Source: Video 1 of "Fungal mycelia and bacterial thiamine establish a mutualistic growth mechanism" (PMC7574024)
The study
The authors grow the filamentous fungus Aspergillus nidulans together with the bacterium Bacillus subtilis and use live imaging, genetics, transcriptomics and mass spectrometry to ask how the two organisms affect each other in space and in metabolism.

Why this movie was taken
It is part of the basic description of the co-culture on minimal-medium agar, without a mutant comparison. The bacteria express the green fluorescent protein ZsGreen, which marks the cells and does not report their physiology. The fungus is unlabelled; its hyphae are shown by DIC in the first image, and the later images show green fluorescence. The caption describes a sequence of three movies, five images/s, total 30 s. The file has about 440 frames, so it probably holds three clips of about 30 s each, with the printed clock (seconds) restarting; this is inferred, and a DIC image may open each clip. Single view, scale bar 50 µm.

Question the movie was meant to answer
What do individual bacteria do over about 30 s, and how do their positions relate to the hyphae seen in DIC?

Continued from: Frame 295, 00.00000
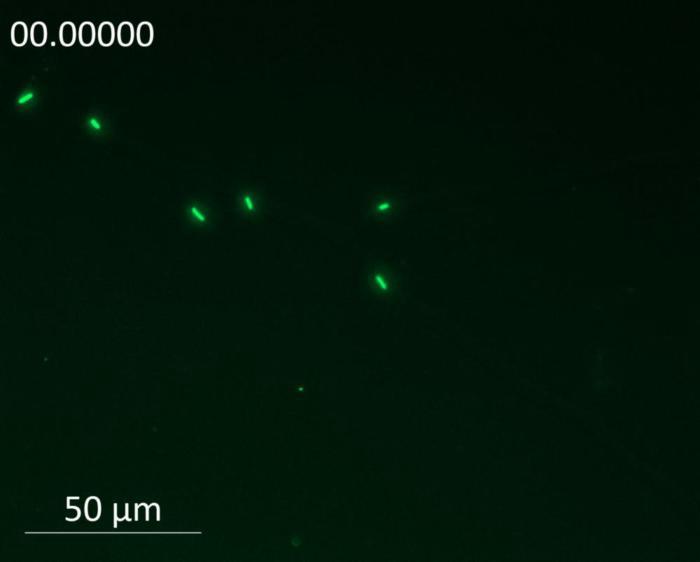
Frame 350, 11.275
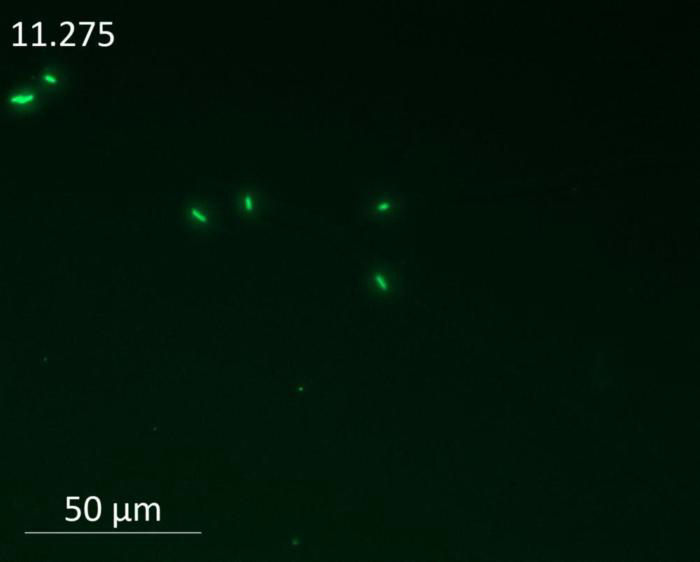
A *B. subtilis* cell resumes slow, uneven travel along the far stretch of the main hypha. For about 2 s it stays still, then pivots and creeps at 1-1.5 µm/s. It next moves at 2 µm/s, peaks near 4-5 µm/s and slows again, covering about 18 µm in all. Several cells have now crawled or stalled on this stretch, so locally high drag in a thin film remains the best explanation. It ends about 10 µm from the far resident because the two lie on opposite flanks of the hypha seen in DIC, each within about 4 µm of the wall, so both sides of the hypha hold bacteria here.

A seventh ZsGreen-marked cell enters from beyond the view, heading inward. It meets the far resident end to end, backs off and hesitates, then overlaps it side by side, while the resident tilts and shifts only about a micrometre. Adhesion is unresolved. Opposing movements make bulk flow an unlikely cause.

The other four cells hold position, including the long one at the base of the short branch, which only turns slightly. Lying beside the wall is thus not enough to make a cell travel.

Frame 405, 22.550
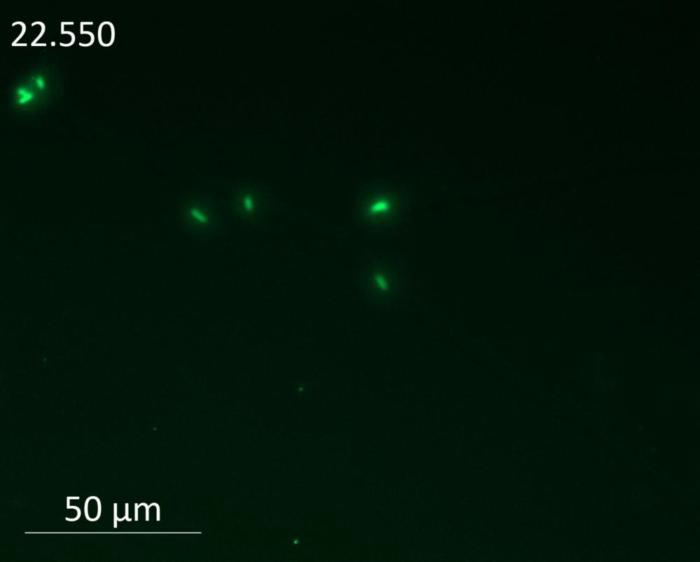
A fast *B. subtilis* swimmer now uses the whole visible hyphal track, moving from the far stretch of the main hypha through the fork onto the side branch. This eighth cell enters beside the far group from outside the view. It covers about 100 µm in 5.7 s, averaging 18 µm/s in bursts: 25-31 µm/s at first, dips to 6-11 µm/s on the far stretch, then 24-31 µm/s past the short branch. There it overlaps and passes the cell beside that branch without sticking, and it moves from one flank of the hypha to the other. At the fork it almost stops for about 0.4 s while its body swings toward the side branch, then runs on at over 20 µm/s. It slows on the far stretch and at the fork, as others did, but recovers quickly, whereas other cells crawl. Local drag therefore probably acts on all cells, and thrust or depth in the film decides how much it holds them.

The swimmer ends overlapping the branch-base cell; the brighter signal is two ZsGreen-filled bodies, and the outcome is open.

In the far group, the newcomer and resident separate into a V and stay together for over 9 s, through adhesion or shared confinement. The slow cell creeps outward another 6 µm, pivots, then backtracks about 3 µm, as after a flagellar reversal or wall contact. The other residents stay put as the swimmer passes.

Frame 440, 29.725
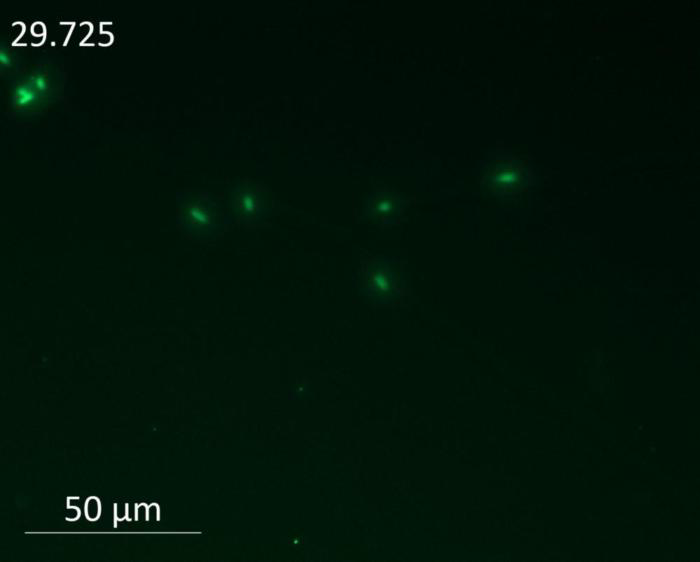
The fast *B. subtilis* swimmer separates from the branch-base cell without sticking, and that cell stays put. The swimmer runs outward along the side branch at 22-27 µm/s, then reverses about 75 µm from the resident. Near the turn its profile is compact and steeply tilted for about half a second, as in a tumble or a flagellar reorientation. No other ZsGreen-marked cell is visible there and other swimmers have crossed this stretch, so the turn needs neither a bacterial collision nor a dead end; a wall contact remains possible.

The swimmer comes back over the same stretch in bursts: it restarts at 11-21 µm/s, nearly halts for about 0.6 s, surges to 19-25 µm/s, then stalls and jitters in place for the last second. It regains its outward speed, so the turn cost no lasting thrust. It halts inbound where it had run freely outward, though, so location alone does not set speed; a partly re-formed flagellar bundle, or a thinner liquid layer a few micrometres away, could explain it.

The far V-shaped pair stays together for all 7 s and the slow cell beside it pauses, so longer contact, by adhesion or confinement, is possible. Another cell appears at the edge beyond them, direction unknown. The other residents hold position.

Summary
*A. nidulans* hyphae act as a nearly fixed track, and *B. subtilis* swims along it, probably in liquid held at the wall. In clip 1, one cell starts along the main hypha by 1.230 s, passes the fork, turns back, and takes the side branch by 12.300 s at about 25 µm/s. A second follows the main hypha at about 4-10 µm/s. In clip 2, a cell makes a round trip through the fork by 20.090 s. In clip 3, another covers about 100 µm by 22.550 s, averaging 18 µm/s in bursts that range from a near-stop to about 30 µm/s, then reverses on the side branch.

Meanwhile three stations remain occupied: the branch base, beside the short branch, and the main hypha's flank below the fork. The flank resident keeps the same place from the DIC images through all three clips. The others pivot or creep as swimmers pass, so self-propulsion fits better than bulk flow. In the paper's movie of flagella-less (Δhag) cells beside a hypha, nine in ten tracked steps are about 1 µm or less per 10 s, which also points to flagella. Most meetings end in separation; one far pair persists for at least 16 s.

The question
The movie answers this partly. Individual bacteria swim, creep, pause, reverse or hold station, and all of them stay along the DIC-defined hyphae. Every ZsGreen-marked cell lies within about 7 µm of a hyphal midline, roughly 5 µm of the wall, in a strip that covers about a sixth of the field. Clip 1 (1.230-12.300 s) and clip 3 (22.550-29.725 s) show the travel best, and clip 2 at 20.090 s shows two-way use.

The movie does not show the liquid, flagella or any attraction to the fungus. Cells outside the focal plane could be missed, identities cannot cross the breaks, and one field without a hypha-free comparison cannot measure preference.

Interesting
1. Swimmers slow at particular places. At the fork, cells stall or drop below about 10 µm/s in all three clips (clip 1, by 29.725 s; clip 2, by 20.090 s, both ways; clip 3, by 22.550 s). On the side branch about 75 µm out, one inbound cell per clip nearly halts, while outbound cells cross at 17 µm/s or more. Branch geometry and a film of uneven depth may cause this, but few cells were seen. Confidence is low to moderate. Map speed by place and direction at many junctions while imaging a dye in the film.

2. Residents stay while neighbours swim past. They may be tethered, trapped in thin film, or in a non-motile state; single *B. subtilis* cells elsewhere express either motility or biofilm genes (PMC6282208). That persistence is clear, its cause is not. Combine a flagellin-promoter reporter and flagellar staining with added liquid to see which residents are released.

3. The highly refractive hypha near the side branch, probably raised or out of focus, carries no visible bacteria. It may lack a connected film, but focus or chance could explain this. Confidence is low. Take focal stacks, then repeat at higher humidity and with a flagellum-less strain.

